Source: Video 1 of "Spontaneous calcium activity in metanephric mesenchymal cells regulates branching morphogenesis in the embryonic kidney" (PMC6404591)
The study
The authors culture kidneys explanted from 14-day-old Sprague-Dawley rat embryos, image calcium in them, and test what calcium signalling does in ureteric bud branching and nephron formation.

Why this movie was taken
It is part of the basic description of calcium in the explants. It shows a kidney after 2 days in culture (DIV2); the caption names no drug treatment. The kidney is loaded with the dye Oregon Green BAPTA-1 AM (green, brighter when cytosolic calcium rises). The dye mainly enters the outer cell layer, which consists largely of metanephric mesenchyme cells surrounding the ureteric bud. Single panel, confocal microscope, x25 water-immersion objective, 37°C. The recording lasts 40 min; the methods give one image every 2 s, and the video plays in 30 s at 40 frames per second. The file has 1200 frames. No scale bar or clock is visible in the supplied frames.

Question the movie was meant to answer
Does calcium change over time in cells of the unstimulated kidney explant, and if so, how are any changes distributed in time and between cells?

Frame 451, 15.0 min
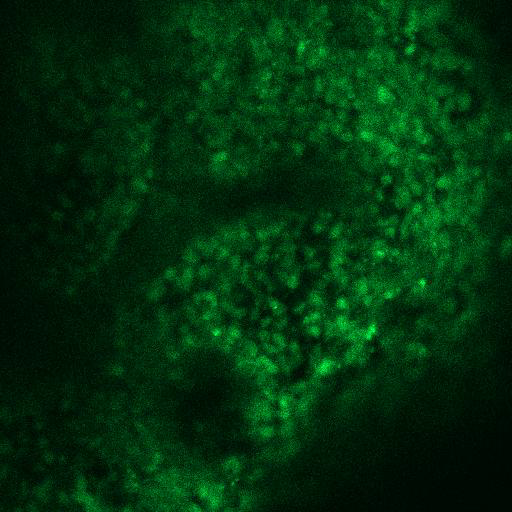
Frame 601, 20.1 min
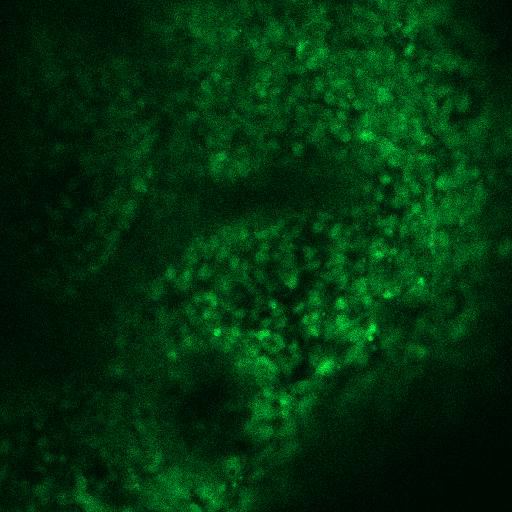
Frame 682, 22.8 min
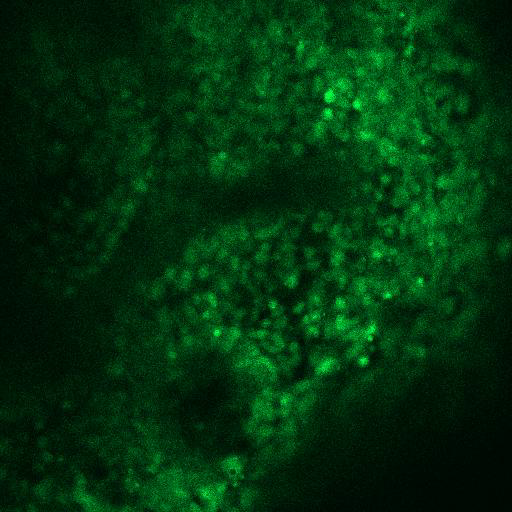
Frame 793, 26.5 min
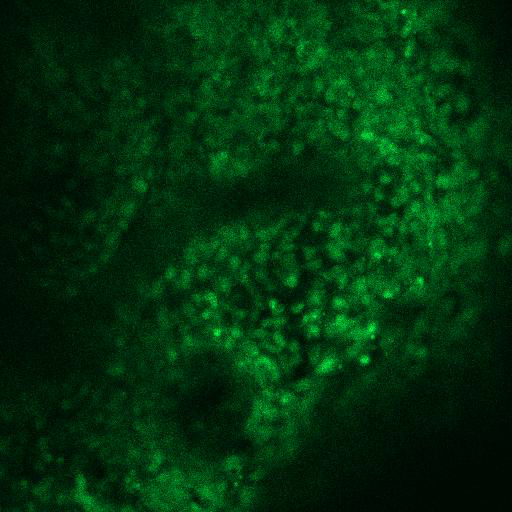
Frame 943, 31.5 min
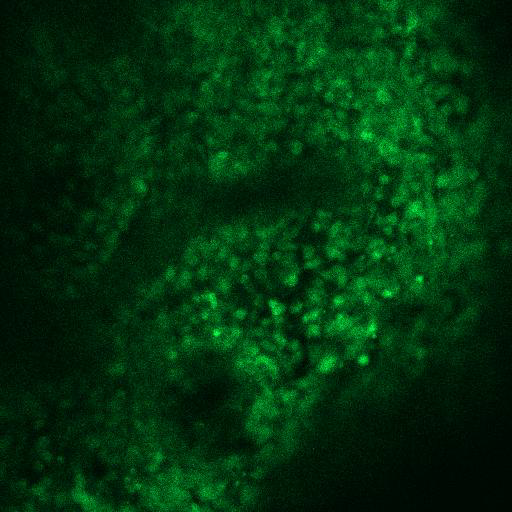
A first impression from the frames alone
One local, self-limiting multicellular calcium wave in otherwise asynchronous mesenchyme. Seen: a few cells brighten near 22.4 min, then neighbours peak in turn until the patch spans about eight or nine cell widths at about 23.1 min. It has mostly cleared by 23.5 min and does not recur. Between 22.8 and 22.9 min the brightest cells change while the tissue keeps its position, so this is not a focus shift. Known: in other tissues gap junctions or extracellular ATP carry such waves. Inference: unstimulated mesenchyme can be recruited as a group with a sharp outer limit, which may mark a coupled compartment such as a cap-mesenchyme domain. The trigger is unknown, and local damage or light stress remain possible.

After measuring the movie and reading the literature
Rare local calcium wave with a wider second rise
Once in 40 minutes, a calcium signal spread from cell to cell through a small surface patch of an untreated rat embryonic kidney, followed seconds later by a second, wider rise in the same patch; the authors already say in one sentence, citing this video, that such spread is rare.

What cannot be tested comes first: there is one event in one kidney, no other movie, and no drug, marker or cell-death dye. Cause and mechanism are therefore inference.

The mesenchyme on this explant flickers cell by cell. Among 295 other events, close neighbours fire together no more often than chance (26 pairs against 30.5 expected, p=0.83). Once, a patch acts as a group. Nothing is visible at frame 671; at 673 (22.40 min) a few cells brighten, and the signal passes left and downward over about 20 s. This first phase is a real spreading wave: delay grows with distance from its origin even when measured regions are kept well apart (rho 0.89, p=0.005 with 14 regions; p=0.02 with 10). Its speed is about 2-5 um/s, on an inferred scale.

A second rise then fills a wider area: 25 of 25 regions against 14 of 25 in the first phase. I first read this as a second outward sweep. The stricter test does not bear that out: ordering falls to p=0.03-0.16, and only 8 of 14 doubly active regions clearly dip between peaks. It is a wider second rise, with travel unproven. The patch peaks 47% above baseline while its surroundings stay within about 3%. A faint tail lasts until about 26 min.

It is not an artefact. Tissue shift is at most 0.05 px, sharpness elsewhere is steady, and the rest of the field does not flash. No other event has even an eighth of its area.

The first reader's observation stands, with a second rise and a slower end added. The interpretation stands in part: group recruitment of untreated cells is seen; a sharply bounded compartment is not, since the edge is graded and the second rise passes the first one's limit. A dying or light-stressed source remains a serious rival. None was seen at the origin, but about 6% of nuclei in control explants are apoptotic, and a cell below the plane would be missed.

The authors knew of such events: spread from cell to cell was 'only rarely observed', citing this video. None of the four figures or the supplement shows it. Short-range intercellular transients are known in fly discs and coordinated mesenchymal calcium in feather and gut. What is left is a modest description of one event's timing and extent. More explants at lower light, gap-junction block versus apyrase, and a cell-death dye would decide its cause.

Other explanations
(1) Agonist burst from a damaged, dying or light-stressed cell at or below the plane: about 0.30. For: single event, local source, slow tail, weakly ordered second rise, repeated laser scanning; TUNEL-positive nuclei are common in control explants (apoptotic index about 6%, Fig 4B). Against: no lysing cell seen at the origin in the frames sampled and origin brightness returns near baseline (x365,y72: 90.4 before, 92.8 after; x381,y79: 81.9 and 88.7). Needs a membrane-integrity dye; cannot be run. (2) Mechanical trigger (constant perfusion; contraction): about 0.1 as trigger, overlapping the others; shift at most 0.05 px argues against contraction. (3) Chance overlap of independent transients: <0.01. (4) Focus shift, laser fluctuation or splice: <0.02. (5) A fixed coupled developmental compartment: about 0.1; geometry gives no support.

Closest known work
Nearest: PMC6404591 (source, opened): rare cell-to-cell spread, citing this video. Left as new: only timing, extent, graded limit and the wider second rise. PMC5317010 (fly discs, opened): locally confined short-travelling spikes and large waves at 15-18 um/s in the pouch; same local class, different tissue. PMC8601605 (wing disc, opened): spikes, intercellular transients and waves, modelled by initiator and standby cells joined by gap junctions; this event resembles an intercellular transient, not tested. PMC6299091 (chick feather mesenchyme, opened): synchronised mesenchymal oscillations reduced by gap-junction or VGCC block; recurrent, unlike this. PMC11458798 (mouse gut mesenchyme, opened): CaV1.2 and gap-junction dependent smooth-muscle waves, far faster. PMC5640625 (astrocytes) and PMC4980486 (disc injury waves): search abstracts only; leads for the ATP and damage rivals. Nine searches turned up no other embryonic-kidney mesenchyme wave.

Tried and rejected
Focus shift, drift, splice, laser flicker. Whole patch brightening at once, rejected for phase 1 but not firmly for phase 2. My own stronger claim of two ordered outward sweeps is withdrawn: with better-separated ROIs phase 2 ordering falls to p=0.03-0.16 and only 8 of 14 or 6 of 10 double responders show a resolved dip. Plane-wave fit poor (R2 0.20 and 0.006). Recurrence: whole-movie scan finds the wave as positive control, nothing comparable; no hidden weaker coordination by pair test (p=0.83). Dying cell at origin not seen. Cells at x472,y66 and x402,y13 brighten before the wave but are remote, and the first also fires without a wave; a causal role is not excluded for the second. A field-wide dip near 26 min is separate from the event.

